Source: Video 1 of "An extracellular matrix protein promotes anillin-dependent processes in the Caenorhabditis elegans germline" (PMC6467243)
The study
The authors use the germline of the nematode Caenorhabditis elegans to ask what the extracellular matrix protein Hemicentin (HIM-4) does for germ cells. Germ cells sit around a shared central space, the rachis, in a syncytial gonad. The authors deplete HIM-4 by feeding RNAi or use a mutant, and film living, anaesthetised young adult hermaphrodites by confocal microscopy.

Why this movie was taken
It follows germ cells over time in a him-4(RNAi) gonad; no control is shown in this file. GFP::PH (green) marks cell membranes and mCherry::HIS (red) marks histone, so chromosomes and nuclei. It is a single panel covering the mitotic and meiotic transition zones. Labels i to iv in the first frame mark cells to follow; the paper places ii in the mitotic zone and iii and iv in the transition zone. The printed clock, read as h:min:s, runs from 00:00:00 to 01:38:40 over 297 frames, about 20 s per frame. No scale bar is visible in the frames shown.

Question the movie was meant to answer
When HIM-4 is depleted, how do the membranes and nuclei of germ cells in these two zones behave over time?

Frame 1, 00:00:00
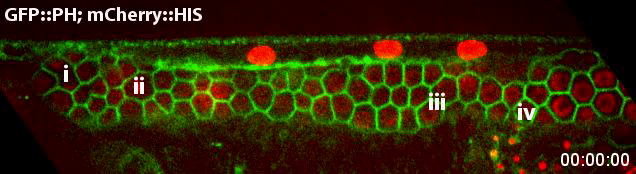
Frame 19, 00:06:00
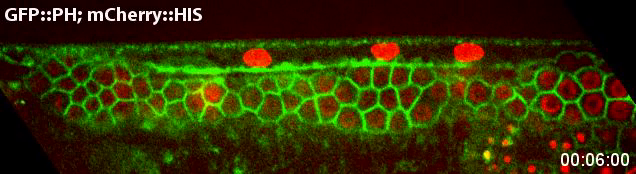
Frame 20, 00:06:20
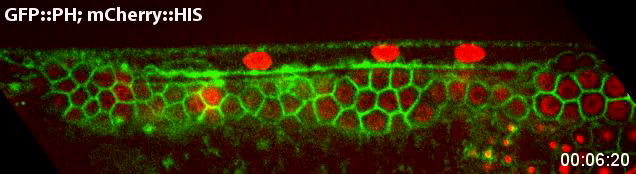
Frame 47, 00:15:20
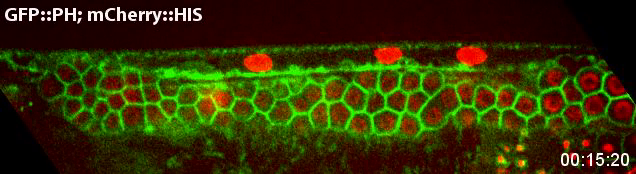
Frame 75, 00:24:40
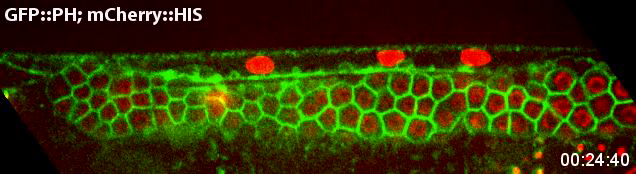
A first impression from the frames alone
A completed division septum holds for about 24 minutes, then retracts between interphase-like sisters. Cell ii segregates its chromosomes at 00:20 to 01:00 and has a continuous septum by about 06:20. That wall stays sharp until about 29:20, opens at one end, leaves a shortening spur and is gone by 32:20. Furrow closure and later partition maintenance are therefore separable in one cell. This suggests a maturation or anchorage step after cytokinesis that fails late. A young septum may be especially vulnerable, but one case cannot show that.

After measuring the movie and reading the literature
New wall between sister germ cells collapses late
In a worm germline depleted of hemicentin, one dividing germ cell built a wall between its daughters that looked closed for about 23 minutes and then disappeared within about two, leaving one cell with two nuclei; the source paper's own figure already shows this cell.

Germ cells in the worm gonad divide but stay joined to a central shaft, the rachis. What cannot be tested here comes first: whether the new wall was sealed in depth, what happened to the contractile ring, and how control walls behave over half an hour. One plane of one depleted gonad is shown, and I could follow two new walls from furrow onwards. One failed, one held.

The failure itself is real. In cell ii the chromosomes part in frames 2-4 and the furrow closes in this plane by frames 20-21, about 06:20-06:40. The middle of the wall stays about 95-165 grey levels above the cell interiors until frame 90. The upper part then drops from 102 to 47 in one frame and to background by frame 94; a lower stub lasts to frame 96 and is gone at 97, 32:00. So the wall stood for about 23 minutes and went in about two. Neighbouring walls kept their contrast, and no wall returned for about 63 minutes. Small frame jumps at 19, 90 and 96 blur the event times by a frame or two, and contrast at the lower end had been weaker, 51-77, since about frame 80. The wall of cell i kept its contrast for about 56 minutes under the same measurement.

Why it failed is inferred. The authors' reading, unstable partitions when hemicentin is low, fits best: pairs iii and iv also lose their walls with no division seen in the movie. The age of those walls is unknown, so they do not show that old and new walls fail equally. A deep gap left by incomplete cytokinesis remains possible: bridges are wider and furrows slower in depleted gonads. A special maturation step for new walls rests on one cell, and septum i passed without trouble.

The other movies opened, V10, V11 and V12, end at about 15, 6.5 and 21 minutes, and two lack a membrane marker. They cannot confirm or refute it.

The observation is the paper's own. Fig 2A row ii prints the wall at 0:00, partly there at 23:40, gone at 27:00, and the cell binucleate at 1:00:20, matching the movie when zero is about 06:20. The text reports about 10% of dividing cells and stable controls, but words it as retraction late in ingression. Figs 5, 6 and S4 stop around ring closure. A hemicentin role in furrow maturation was already reviewed in 2013 (PMC3707829). What remains is one point of emphasis: in one cell, closing a wall and keeping it came apart.

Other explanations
(a) Incomplete cytokinesis: the surface looks closed but an over-wide deep gap towards the rachis remained and spread upward. For: single plane shown although Methods describe Z-stacks; wider rachis bridges (Fig 2C); furrows are slower in him-4(RNAi) (Figs 5, S4A); contrast at one end of the septum fell to about 51-77 some minutes before the other end opened. Against: continuous in-plane wall for 23 min. About 28%, not excluded. (b) A distinct maturation or anchoring step peculiar to new septa. For: the delay between closure and loss. Against: n=1, septum i held, no age comparison possible. About 10%. (c) Focus, drift, bleaching or septum tilt. For: small frame jumps at 90 and 96. Against: neighbours keep contrast, the spur shortens progressively, the wall does not return for about 63 min. About 2%.

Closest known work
PMC6467243 (source, opened): same cell and times, same conclusion of membrane destabilisation; no argument that closure and upkeep are separable. PMC3707829 (hemicentin review, opened at passages): hemicentin in cleavage furrow maturation and furrow retraction giving multinucleate mouse blastomeres, and the debate whether worm multinucleate germ cells arise by fusion of neighbours; no timed closed worm septum. It cites Xu & Vogel 2011, "A secreted protein promotes cleavage furrow maturation during cytokinesis" (PMC3046554, not openable), which may be closer still. PMC6053125 (opened at passages): wild-type binucleate germ cells appear to form by fusion of postmitotic cells; differs in genotype and origin. PMC6224597 (opened at passages): germ cell membranes collapse after actomyosin inhibition; differs in being drug-induced. Left as new: only the explicit reading of the printed delay as two separable steps, in one cell.

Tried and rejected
Focus, bleaching, spliced frames: rejected as the cause. Tilting out of plane: rejected, no wall returns for about 63 min. Repeats in V10-V12: too short or no membrane marker. More septa: two other mitoses were cropped (distal, from frame 13; below cell ii, near frame 205), but their septa could not be followed clearly enough to count. Unlabelled outlined cell in Fig 2A: origin not resolved. Withdrawn from my first draft: a trend in nuclear separation, and iii/iv as proof that old walls fail.

